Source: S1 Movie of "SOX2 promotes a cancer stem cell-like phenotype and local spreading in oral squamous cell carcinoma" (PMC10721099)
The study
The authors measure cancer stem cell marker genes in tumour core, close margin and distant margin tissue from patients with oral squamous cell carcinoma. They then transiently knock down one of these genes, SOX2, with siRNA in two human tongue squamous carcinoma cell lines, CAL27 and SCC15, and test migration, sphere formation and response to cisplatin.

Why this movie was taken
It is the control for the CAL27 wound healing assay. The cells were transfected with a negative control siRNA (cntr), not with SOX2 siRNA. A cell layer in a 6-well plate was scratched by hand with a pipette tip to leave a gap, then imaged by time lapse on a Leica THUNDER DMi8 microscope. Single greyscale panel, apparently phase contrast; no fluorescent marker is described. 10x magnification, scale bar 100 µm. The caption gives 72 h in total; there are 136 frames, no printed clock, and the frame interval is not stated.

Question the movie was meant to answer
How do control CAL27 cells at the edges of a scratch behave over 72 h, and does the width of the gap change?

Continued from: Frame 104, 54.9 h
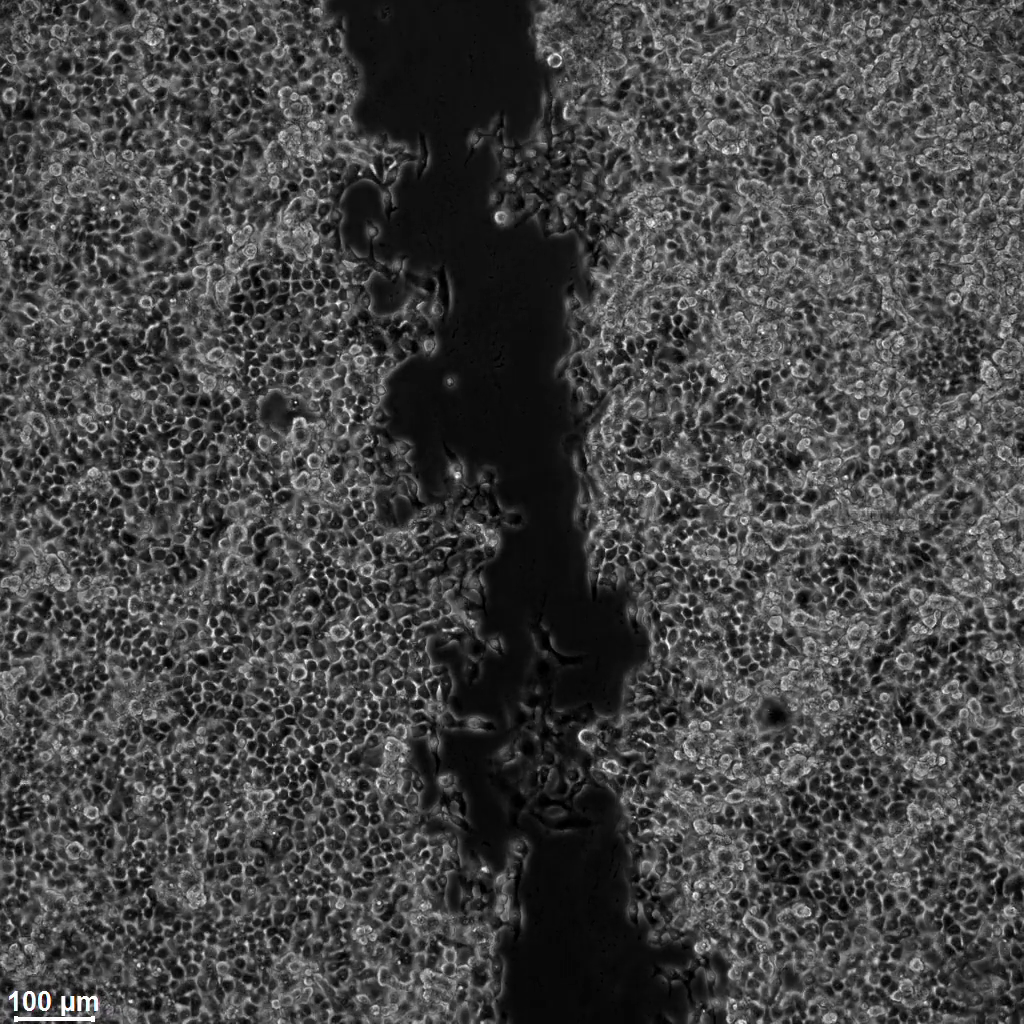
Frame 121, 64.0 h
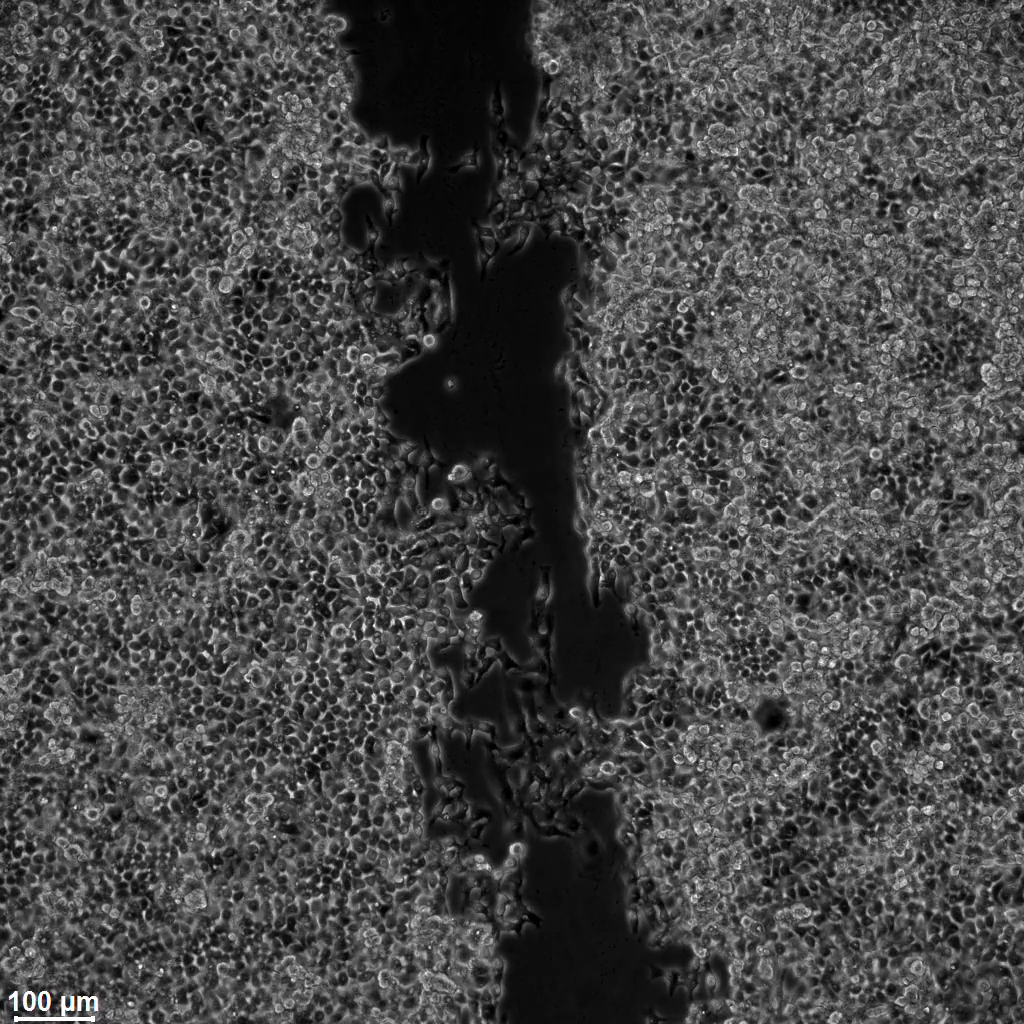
CAL27 cells from opposite margins have now met and stayed joined, so the wound no longer runs as one continuous gap. Several links form within about 3 h. A flat cell at the lower end of the right tongue reaches the left margin at about 57-58 h without rounding first. The slender left cell rounds at 57.6 h, is a bright doublet at 58.1 h, and spread cells in its place connect with the tongue by 59.7 h. Left-margin cells above also link to the tongue by 59.7 h, beside another cell that pairs at 58.7 h. Mitosis therefore probably supplied cells to some links but was not needed for all. The contacts have held for over 4 h rather than recoiling, consistent with new cadherin junctions, though phase contrast cannot show these.

The bridges are loose networks that enclose angular cell-free pockets, so contact comes before filling. The tongue's upper cells still extend along the wound axis. At the upper right, the leading cell creeps toward the left margin while the strand tying it to its group stretches and disappears by 62.4 h. It is left alone in the gap, between groups still about 75 µm apart. The wide top opening and the concave middle stretches barely move, and mean advance falls to about 1 µm/h per side. The small gap in the left sheet narrows but stays open.

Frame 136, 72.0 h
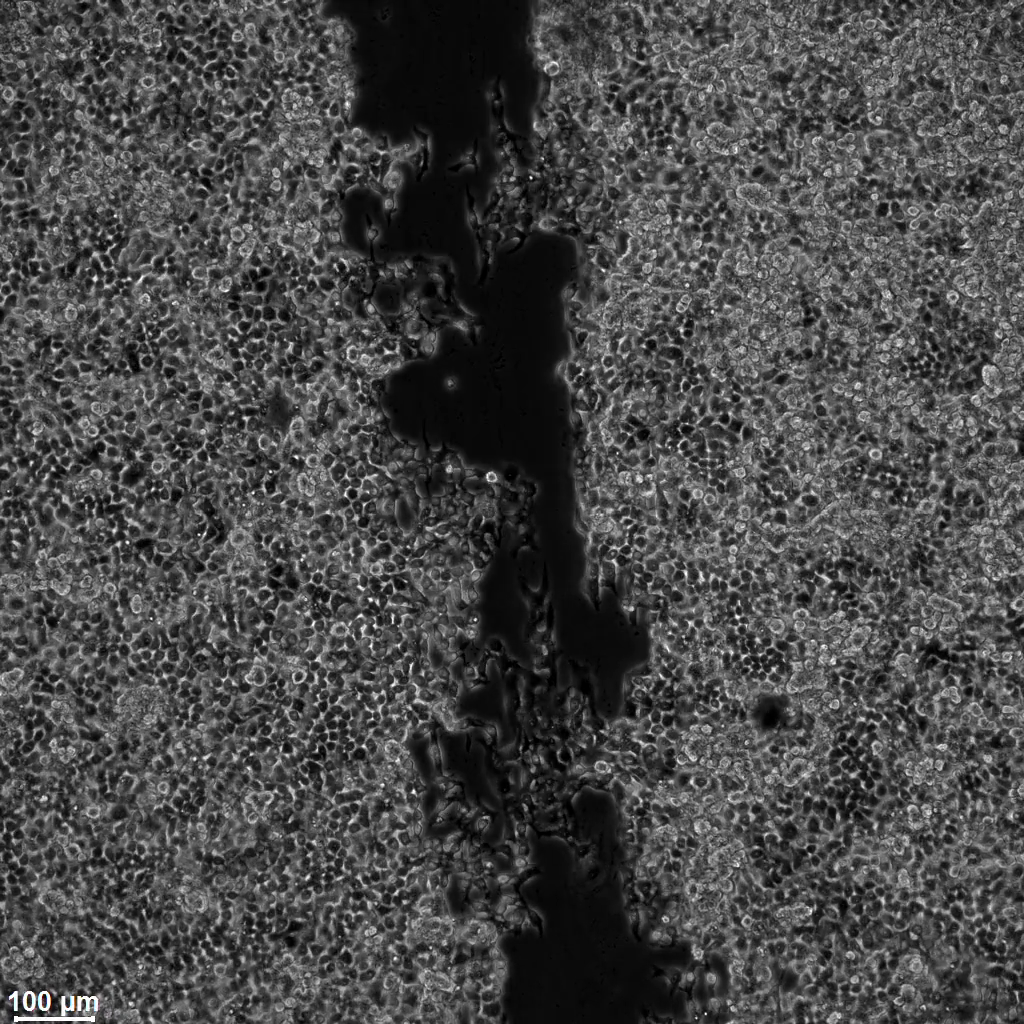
CAL27 cells end the 72 h with a wound that is bridged but not closed. The lower bridge has held for about 12 h and is thickening: cells fill some pockets and narrow the one along its upper left side, consistent with stable adhesion. Edge cells still seem to divide, with different outcomes. Below the middle left bay, two rounded cells pair at 64.5 h and flat cells replace them within about 2-3 h. Above the bay, a round cell becomes a doublet by 65.1 h, but both halves stay compact to 72 h. The fan-like protrusion there belongs to a flat neighbour, which carries the group about 30 µm forward. Mitosis fits both, yet it does not promptly yield crawling cells each time. Another round cell below the bay persists from about 67 h, so it is more likely loosely attached or dying.

The lone upper cell still stands between the opposing groups without clear contact on either side. The middle bays and top opening barely move, leaving gaps of about 200 µm beside dense sheets, and mean advance is below 1 µm/h per side. Cell shortage is therefore an unlikely limit; edge restraint or weak protrusion is more plausible. These controls migrate unevenly and probably proliferate, so closure alone cannot isolate a SOX2 effect on motility.

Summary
CAL27 cells behave as a coupled epithelial sheet: edge cells crawl into free space, neighbours move with them, and growth appears to add cells behind. At 0 h the fronts stood about 450 µm apart, and holes already interrupted the left sheet. Both fronts advanced almost at once, roughly 10 µm/h per side through the middle by 2.7 h, probably by crawling and spreading. By 11 h the cells had closed most of the older holes in the left sheet, and the front had slowed to about 4-5 µm/h per side. From 11 to 46 h mean advance was only about 2-3 µm/h per side while the sheets packed more densely, probably through division. From about 28 h, small protruding groups did most of the advancing while concave stretches stalled. Opposing cells met around the lower right tongue between about 57 and 60 h. Some links followed a probable division and at least one did not, and the bridge held to 72 h. It thickened around open pockets, but mean advance fell below 1 µm/h per side and the wound never closed.

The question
Control edge cells advance from both sides, first as cohesive fronts and later as scattered groups of elongated cells that bridge the wound. The gap clearly narrows, from about 450 µm at 0 h to roughly 330 µm at 11.2 h and 210 µm at 36.8 h. By 72 h its width ranges from zero at the lower bridge to about 200 µm at the top opening and the deepest left bay. Frames at 0, 11.2, 36.8 and 72 h show this best. The movie answers the question clearly for this field, though one average width would hide the uneven closure. It cannot separate migration from proliferation. In the paper's SOX2 siRNA movie, mean cell-free width falls from about 460 to 210 µm with no bridge, against about 470 to 120 µm here, but one field each cannot establish a SOX2 effect.

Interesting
Some edges stall beside crowded sheets. The top opening and middle bays barely move after 36.8 h. The stall is clear; its cause is not. In other epithelia, concave edges favour purse-string contraction and convex ones crawling (PMC12527913), so actin cables are possible; poor adhesion or scratch-damaged matrix could also restrain them. Live actin imaging, laser ablation of the edge, and a removable-insert gap on fresh matrix would separate these.

Late edge cells elongate along the wound, not across it (54.9 and 72 h). The orientation is fairly clear. Faint scratch marks run the same way, so contact guidance is possible; weaker junctions or a partial epithelial-mesenchymal shift are alternatives. Compare scratches with insert gaps, and stain E-cadherin and vimentin.

Leading cells seem to divide, usually respreading soon after (27.7, 49.1 and 58.1 h), although one pair at 65.1 h stays compact to the end. I am fairly confident most are mitoses. Division might supply leaders, loosen crowding, or release single cells, as one upper right cell ends up alone in the gap. A histone reporter would confirm it, and blocking proliferation would show whether bridging needs it.

